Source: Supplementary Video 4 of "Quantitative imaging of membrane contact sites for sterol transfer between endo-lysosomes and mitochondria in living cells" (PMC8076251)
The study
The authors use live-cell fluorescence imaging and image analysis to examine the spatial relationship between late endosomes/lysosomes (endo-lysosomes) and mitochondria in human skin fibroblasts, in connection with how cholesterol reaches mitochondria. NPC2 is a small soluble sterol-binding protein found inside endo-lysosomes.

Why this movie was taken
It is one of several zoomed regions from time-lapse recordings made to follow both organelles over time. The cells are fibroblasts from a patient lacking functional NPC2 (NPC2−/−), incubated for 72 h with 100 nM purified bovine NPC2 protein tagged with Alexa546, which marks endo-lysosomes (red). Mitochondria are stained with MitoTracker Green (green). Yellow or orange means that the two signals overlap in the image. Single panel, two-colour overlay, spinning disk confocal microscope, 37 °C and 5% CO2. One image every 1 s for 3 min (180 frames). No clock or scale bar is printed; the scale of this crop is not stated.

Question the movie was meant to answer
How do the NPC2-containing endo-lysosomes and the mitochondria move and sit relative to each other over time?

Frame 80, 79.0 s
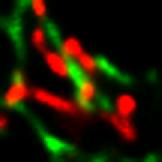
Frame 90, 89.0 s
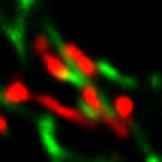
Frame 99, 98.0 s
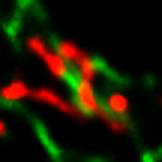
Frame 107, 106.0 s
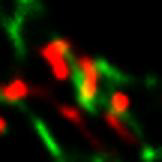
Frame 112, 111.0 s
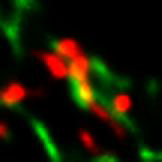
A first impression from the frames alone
A mitochondrial piece repeatedly runs along the same endo-lysosome and back. Frames: the bright MitoTracker limb leaves the lower resident for the visitor at about 81 s, returns by 86 s, overlaps the visitor's far end at 92 s, returns by 97 s, and after 128 s runs the visitor's whole length to emerge at its far tip at 132 s, sliding back over it by 138-143 s. A small MitoTracker stub stays by the lower resident at 81, 92 and 132 s. Inference: the path and the stub left behind recur, so this looks like repeated travel on one route with a fixed anchor at the resident, and the mitochondrion swaps endo-lysosome partners within seconds. Whether a thin tubule connects stub and runner, giving elastic return, is unknown. Most accounts have lysosomes approaching mitochondria; here the mitochondrion does the moving.

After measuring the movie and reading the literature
Mitochondrial fragment shuttles between two neighbouring endo-lysosomes
In one cell, a small bright piece of mitochondrion left a dimmer piece behind three times in about a minute, twice running over a neighbouring endo-lysosome, but it did not always take the same path and no connecting thread was seen during the long runs.

First, what cannot be tested. The file has one focal plane and no label for microtubules, motors or ER, so track, motor, membrane contact and continuity between stub and runner are all inference. The claim rests on one mitochondrial piece in one cell.

The movie shows a crowded corner of a fibroblast where endo-lysosomes and a dim mitochondrial tubule lie along one axis. The reader claimed that a bright mitochondrial piece repeatedly leaves the 'lower resident', runs along the same 'visitor' endo-lysosome and comes back, leaving a stub.

The motion is real. There are three excursions in the window. At frame 92 the piece touches the visitor's near end, at frame 93 it lies inside the visitor's outline about 1.4 um away, and by frame 95 it is back. The visitor moves only about 3 px and an unrelated mitochondrion keeps its place and brightness. Between frames 129 and 133 the piece travels the visitor's length and emerges as green beyond its tip, which bleed-through cannot explain. A stub remains in 3 of 3, and the local green total holds to about 6% across the fast events.

The interpretation must be narrowed. Only 2 of 3 excursions run over the visitor; the one at frames 82-84 follows the dim mitochondrial tubule. Only 2 of 3 return promptly. After frame 133 the piece slides partly back, some of that shift being a thresholding effect, and stays on the visitor for about 26 s; then a piece appears free below it and reaches the stub another way. The stub's own signal varies between frames, so exchange between stub and runner is not cleanly balanced. In the long runs the straight gap between them is at background. Elastic return is therefore unsupported, though deconvolution could hide a thin tubule. A 'fixed anchor' means only that a dim stub stays near one endo-lysosome.

Best reading: two-way transport of a small mitochondrial fragment, with speeds inside the contact-site velocities the authors plot.

None of five other movies shows the stub-and-runner pattern; two (Videos 7 and 8) show small mitochondrial pieces jumping around moving endo-lysosomes. The paper describes Video 4 only as endo-lysosomes gliding along mitochondria, and Fig. 7 does not show this region as a montage. It does report back-and-forth contacts, kiss-and-run and a shared track. Kinesin-driven extension and retraction of mitochondria and tethering and untethering of lysosomes are established. What is left is one example in which the mitochondrial piece makes the fast moves.

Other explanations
1. Stub and runner joined by a thin tubule (dynamic tubulation, nanotunnel or a stretched mitochondrion), perhaps elastic. About 23%. For: return to the stub soon after 2 of 3 excursions; 20-29 grey-level bridge at f82-84 and f94. Against: that bridge lies next to the resident dim tubule; no bridge at f93 and f131-134; the piece stayed away for about 26 s after f133. Deconvolution with background correction could erase a thin tubule, and a curved one would miss the straight profile: not excluded.
2. Different mitochondria enter and leave focus. About 10%. For: one plane; stub sum rises at f93 and dips at f83 and f130. Against: box total within about 6% across each fast event; right-hand mitochondrion and visitor unchanged.
3. The endo-lysosome tows the piece. About 5% for the fast runs (visitor about 3 px, piece 31 px at f92-93). Plausible for f138-149, when they move together.
4. Display artefact, bleed-through or spliced frames. About 2%: no repeated frames, lone red vesicles nearly free of green, green beyond the red tip at f133.

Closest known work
Nearest opened: PMC8076251 (the source). Same: back-and-forth contact sites, kiss-and-run with small mitochondria, shared-track idea. Differs: Video 4 is described with the endo-lysosome as the mover.
PMC7478960 (opened, passages): thin tubules rapidly extended from and retracted into mitochondria by KIF5B on microtubules. Same: fast mitochondrial in-and-out motion. Differs: ER contacts and nucleoids; no tubule is visible in our long runs.
PMC7985376 (opened, passages): mitochondria-lysosome contacts form and untether, average 88 s, with reduced motility of both while tethered in neurites. Differs: here fast displacement occurs over the endo-lysosome.
PMC10998583 (abstract opening only): force-driven thin-tail fission, a possible origin of stub plus runner, untested here.
PMC5670236 (abstract opening only): two-colour super-resolution of lysosome-mitochondrion interactions.
Guo 2018 and Wong 2019 were seen only as references and not read.
LEFT AS NEW: one example, in one cell, in which the mitochondrial piece does the fast moving between two endo-lysosomes and leaves a stub.

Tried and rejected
Drift and focus: registration shifts of 0-4 px over 10-frame blocks, against jumps of 23-31 px in 1 s. Repeated or spliced frames: no repeats; largest frame-to-frame changes at f15-16 and f76-77, outside the excursions. Bleed-through: rejected. Visible straight tubule: none at f93 or f131-134, although the same profile detects 20-29 grey levels at f82-84. Clean exchange between stub and runner: not obtained, components merge with the dim tubule and the stub sum varies. Full return at f138: weakened, since the thresholded area grew at the same time. Excursion detector in five other movies: strong only in Videos 7 and 8, where whole small organelles jump about, so it is not specific to this pattern.

